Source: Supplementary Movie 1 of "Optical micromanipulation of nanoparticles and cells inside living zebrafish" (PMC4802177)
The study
The authors use optical tweezers (a focused 1,064 nm laser) in living zebrafish larvae, to test whether injected particles, bacteria and the fish's own cells can be handled inside the animal while it is imaged.

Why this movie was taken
It is an overview of the model animal at low magnification, before the close-up trapping experiments. One whole larva is seen in a single greyscale panel that appears to be transmitted light, with no fluorescent marker shown. Larvae in the study were kept in phenylthiourea, which prevents pigment from forming, and were anaesthetised with tricaine for injection and tweezers work; injections were done at about 2 days old. The exact age, fish line, anaesthesia and microscope for this movie are not stated. The printed clock runs from 0.0 to 15.8 s over 102 frames, about 0.16 s apart. Scale bar 250 µm.

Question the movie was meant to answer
What can be seen of a whole living larva in transmitted light, and does anything in it change or move over these seconds?

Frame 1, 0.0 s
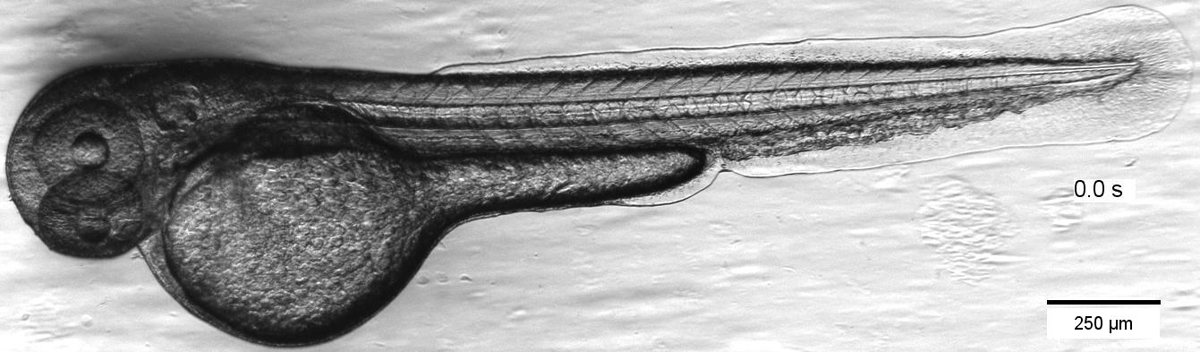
This zebrafish larva is a complete small vertebrate, still fed by its yolk and clear enough for light, including a trapping laser, to reach many of its tissues. With pigment blocked, scattering and refraction make the contrast: the yolk ball and its extension look dark and granular because dense yolk scatters light, while the thin fin fold is almost transparent. The eyes have formed round lenses but show no dark pigment layer, as expected under phenylthiourea. Large vacuolated cells fill the notochord, a stiff, pressurised rod, and slanted boundaries divide the trunk muscle into segments. Below it in the tail lies the rough, porous tissue where the caudal vein plexus forms.

In larvae of this stage, the heart, tucked between head and yolk, drives blood down the dorsal aorta beneath the notochord; blood returns through the caudal and cardinal veins and across the yolk. These vessels are where the study injects and traps particles and cells.

The large yolk, the body length of about 2.6 mm and the still-flexed head suggest an age of roughly one and a half to two days. The body lies straight and intact, consistent with anaesthesia but not proof of it. One frame cannot show heartbeat or blood flow; the following seconds must test for both.

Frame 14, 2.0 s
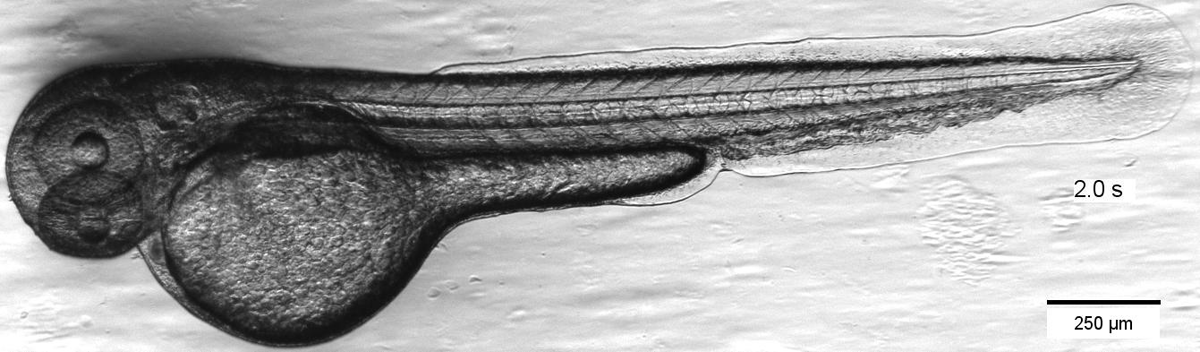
The heart is beating and blood is circulating. In the clear pericardial space between head and yolk, a rounded chamber swells and vanishes about every second frame, close to 2.8 beats per second. Each beat is sampled only about twice, so a rate near 3.6 could look the same.

The effect reaches the tail. Red cells, which refract light, stream headward through the caudal vein plexus at about 85 µm/s, the direction expected of venous return. That stream is what keeps reshuffling the grain below the notochord, while the scalloped lower border of the plexus holds its shape.

The trunk makes no sudden twitch. Tricaine, which blocks voltage-gated sodium channels, would explain a quiet body with continuing circulation, but two seconds of rest in an unanaesthetised larva could look the same. The tail is not perfectly still: its tip glides about 3 µm dorsally while the head barely moves. So smooth a motion looks more like passive drift than muscle contraction.

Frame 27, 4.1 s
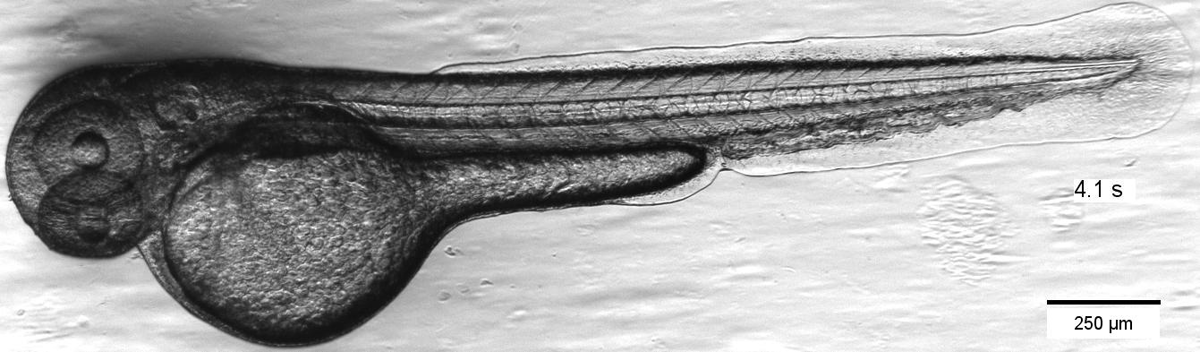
The main circuit of the trunk shows itself as two opposed streams beneath the notochord. In the dorsal aorta, just under it, blood cells run tailward at roughly 500 µm/s; in the posterior cardinal vein below, they return headward at about 300 µm/s. Once the tail blood enters the plexus it moves at only about 85 µm/s. The plexus spreads the flow over several channels, so slowing there is what a larger total cross-section would produce. Macrophages and blood stem cells also occupy this tissue in other larvae, but they crawl only micrometres per minute and could not make these streams.

Flow is not equal everywhere. In one intersegmental vessel above the yolk extension, red cells sit still until about 3.7 s, slip some 10 µm ventrally, then stop again, so that vessel is barely driven, or partly blocked, while the aorta beneath it runs freely.

The heart keeps beating. There is no twitch, and the tail continues its smooth dorsal glide by another 2 to 3 µm.

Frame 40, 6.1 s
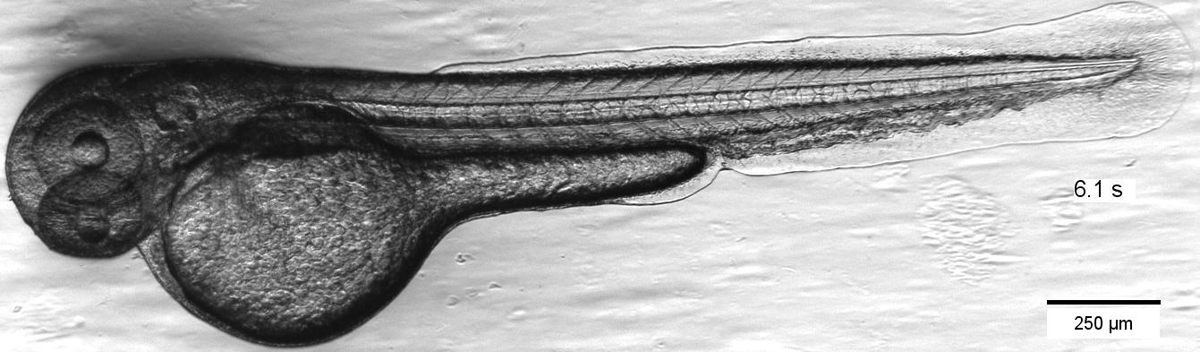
Blood also climbs and drains through the trunk between the muscle segments. In an intersegmental vessel near the end of the yolk extension, a single red cell is followed from about 5.2 s, travelling ventrally some 80 µm in a little over a second, about 64 µm/s. Moving from the back toward the axial vessels, it marks this vessel as venous in function. In other embryos these vessels first form as arteries, and about half become veins (PMC6737902).

In the caudal vein plexus the lighter gaps stay fixed while the grain streams headward around them. They behave as islands of tissue between channels, tens of micrometres long. In other embryos such intercapillary meshes are normal at this stage and are later pruned as flow concentrates in fewer channels (PMC10706262).

The stalled red cells in the more anterior vessel do not advance. The heart keeps its pace, the larva does not twitch, and the tail drifts dorsally by nearly 2 µm more.

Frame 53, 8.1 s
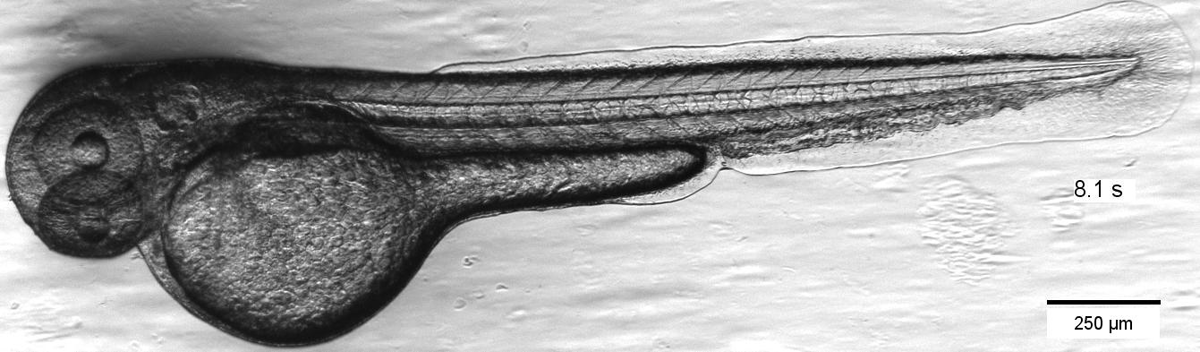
The aorta carries the heart's pulse, and the vein largely does not. Just under the notochord, aortic blood in the trunk keeps running tailward and its speed rises and falls at the heart rate. Over the first eight seconds it swings between roughly 400 and 900 µm/s. It never reverses, so the flow surges with each beat and slows between beats. In the cardinal vein no such swing stands out, while in the slow plexus a weak one remains, around 13 µm/s on a mean of 90. The small vessels and compliant walls between artery and vein probably damp the pulse.

At six frames per second each beat is sampled only two or three times. The rhythm emerges only because many beats agree, and the true peak speed may be higher.

The plexus keeps its layout of ragged strands separated by quiet islands. The larva does not twitch, and the tail tip has now glided about 9 µm dorsally from where it began.

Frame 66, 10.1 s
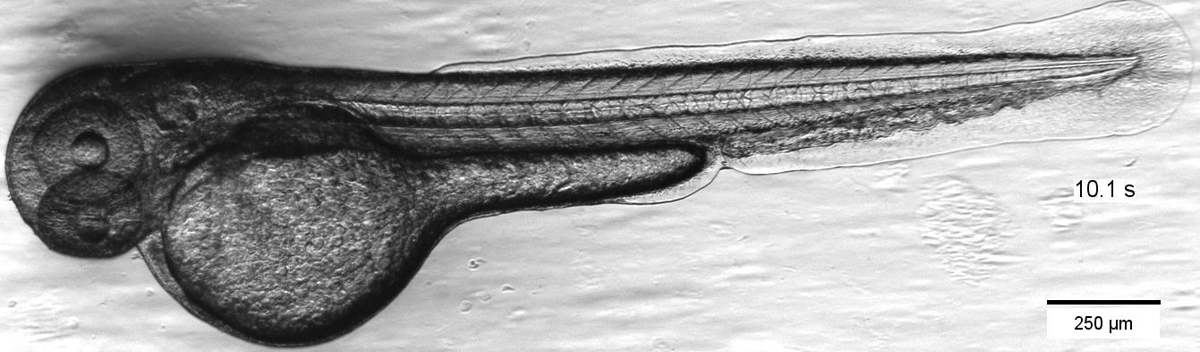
The stalled intersegmental vessel clears. The red cells that had sat in it for more than nine seconds start moving at about 9.4 s and slip away ventrally within roughly a second, toward the axial vessels. A short-lived plug, or a small pressure difference along a vessel still settling between arterial and venous roles, could hold cells and then let them go; the movie cannot separate these.

In the caudal vein plexus, a dark patch keeps reappearing at the border of the upper strand. It stays fixed to the tissue, about 30 µm across. Its lower part is as still as the notochord, while its upper edge flickers as blood cells pass. It is therefore probably stationary tissue between channels, perhaps a mesh of wall cells or a resident blood-cell cluster, with red cells streaming headward around it.

The aorta and plexus keep flowing in opposite directions, the heart keeps beating, and no twitch appears. The tail glides another 2 µm dorsally.

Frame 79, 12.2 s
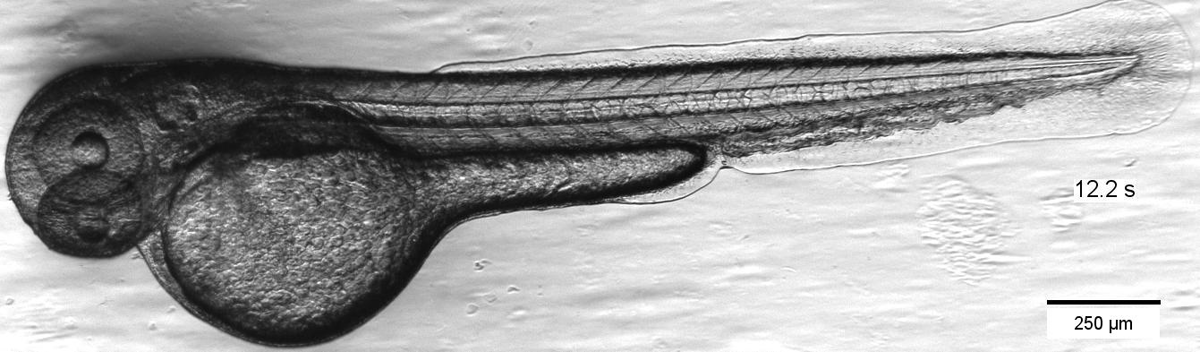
Blood turns back before the tail tip. The aortic stream runs along the underside of the notochord, and the venous channels below converge on it until the two meet in a pointed loop, about 170 µm short of the notochord's end. Beyond the loop almost nothing moves except a faint flicker, so the tip, with the small spur on its lower edge, probably has little or no red-cell flow yet. In other embryos most circulating cells at about two days are confined to a loop of this kind, made by the dorsal aorta and the most ventral branch of the plexus, the caudal vein (PMC10706262).

Blood reaches the loop tailward in the aorta and leaves the plexus headward. Within the last short bend the channels are too narrow and the flow too fast here to follow the turn itself.

The notched lower border keeps its shape, so vessel swelling does not explain the changing grain. The tail as a whole glides nearly 3 µm further dorsally, still without a twitch.

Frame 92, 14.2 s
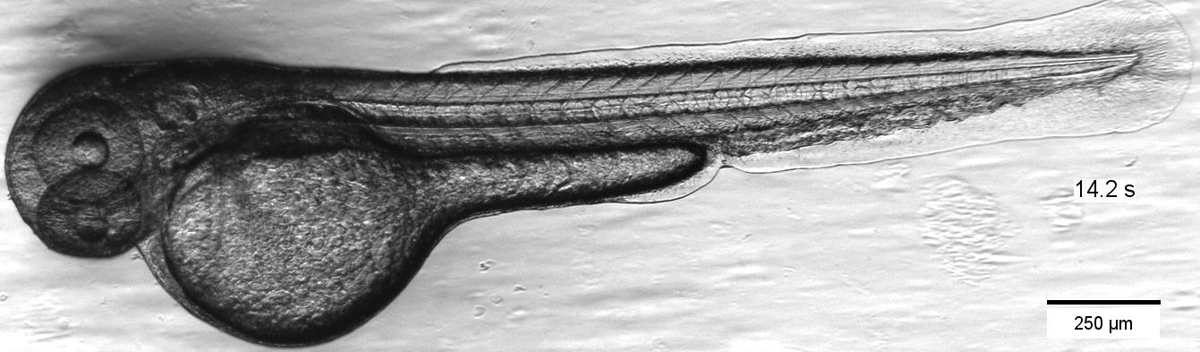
Venous blood crosses the yolk as a broad sheet on its way back to the heart. This is the common cardinal vein, about 110 µm wide where it leaves the dorsal side and about 210 µm wide halfway down. Blood enters it moving ventrally at roughly 110 µm/s, slows to about 50 µm/s as the sheet widens, and bends toward the heart at the yolk's front. Slowing with widening is what conservation of flow predicts.

In the tail, the plexus alternates between smoother and more finely broken grain. The alternation follows the heart: red-cell speed in the ventral channel rises and falls by about 17 µm/s, at the heart rate, around a mean of 86. Faster cells would smear into streaks and slower ones stay grainy, so heartbeat-driven surges probably do reach the plexus, though weakly.

The trunk muscle makes no twitch. The tail's dorsal glide quickens to about 1.8 µm/s at its tip, adding nearly 4 µm, still smooth from moment to moment.

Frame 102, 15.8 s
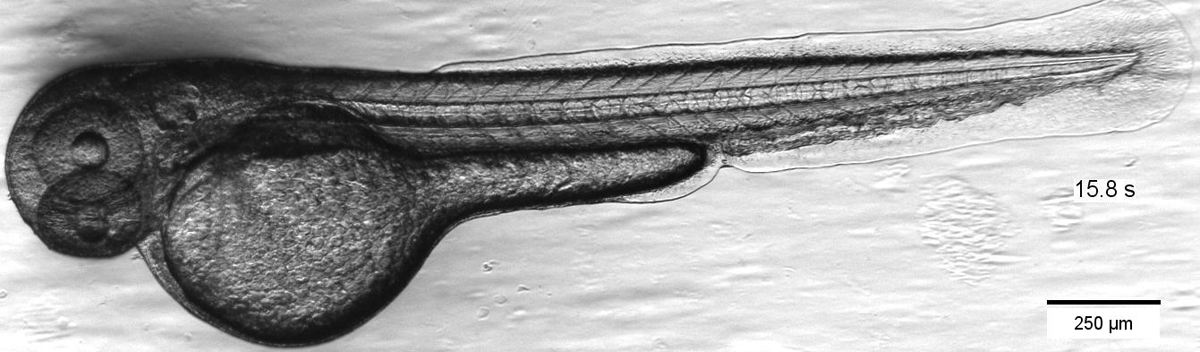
The heart is still beating and the whole circuit still flows as the movie ends. Aortic blood runs tailward, the plexus and cardinal vein carry it headward, and the sheet over the yolk returns it to the heart. The intersegmental vessel that had held stalled cells is now perfused: fresh red cells enter its dorsal end from about 14.2 s and move ventrally about 40 µm by the last frame. Its earlier stall was therefore temporary.

The dark patch in the plexus remains in place, which fits stationary tissue between channels.

The tail tip ends about 20 µm dorsal to where it started, whereas the eye and yolk moved only 1 to 2 µm. Displacement grows steadily toward the tip, and no step between frames exceeds half a micrometre, so the trunk swung slowly about the yolk without a twitch. Circulation with quiet skeletal muscle would suit optical trapping and would fit anaesthesia without proving it, although a 20 µm drift would need to be restrained or followed.

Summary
This young zebrafish larva lives on its yolk while a beating heart drives a complete circulation. From 0.0 to 15.8 s a chamber between head and yolk fills and empties about 2.8 times per second, roughly 170 beats per minute. Red cells run tailward in the dorsal aorta at about 500 µm/s, surging with each beat. They turn back about 170 µm short of the notochord tip, creep headward through the caudal vein plexus at about 85 µm/s, and speed up to about 300 µm/s in the cardinal vein. A broad sheet, the common cardinal vein, carries blood ventrally over the yolk to the heart. Small vessels between the muscle segments and along the back are also perfused. The plexus keeps its fixed islands of tissue while cells stream around them.

The skeletal muscle makes no visible twitch, but the trunk swings slowly about the yolk: the tail tip moves about 20 µm dorsally, the eye and yolk only 1 to 2 µm.

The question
Much can be seen without any label. The anatomy is clear in every frame: eyes with lenses, probable ear vesicle, yolk and its extension, notochord, muscle segments, plexus and fin fold. Three things change: the heart beats, blood flows, and the tail drifts. Flow direction and approximate speed can be read in the aorta, cardinal vein, plexus and yolk sheet, and single red cells can be followed in the slower intersegmental vessels. The limits come from sampling. With only about two frames per beat, a heart rate near 3.6 per second is not strictly excluded, and peak aortic speed is uncertain. In one unanaesthetised series, hearts beat 137 times per minute at 48 hours and 171 at 72 hours (PMC13262856), so 170 is plausible but does not fix the age. Stillness does not prove anaesthesia.

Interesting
First, the pulse fades along the circuit. Aortic speed in the trunk swings by about 200 µm/s either side of its mean at the heart rate, the ventral plexus by only about 15, and no swing was detected in the cardinal vein. Damping by small vessels and soft walls is the likely cause. I am confident of the aortic pulse, less of the venous steadiness. Filming at 100 frames per second or more would settle both.

Second, one intersegmental vessel held stalled red cells for about nine seconds, then cleared, and refilled from its dorsal end after 14.2 s. Of nineteen such positions examined, eight clearly carried cells ventrally and three dorsally; the rest were unclear, and fast arterial vessels are the easiest to miss. In other embryos the final balance is about half arteries and half veins (PMC6737902). The stall may reflect a passing plug or a vessel with little pressure difference along it. Following it for minutes with endothelial and red-cell reporters would separate these.

Third, the tail's slow dorsal swing is probably passive. Particles behind the yolk drift tailward, those by the head drift the opposite way, and several below the tail drift dorsally, so fluid seems to spread away from the yolk and may carry the free tail. The tail could instead drag the nearby fluid, and weak muscle tone remains possible. Tracking the notochord with the medium still, with and without tricaine, would help. It matters for trapping, where micrometres count.

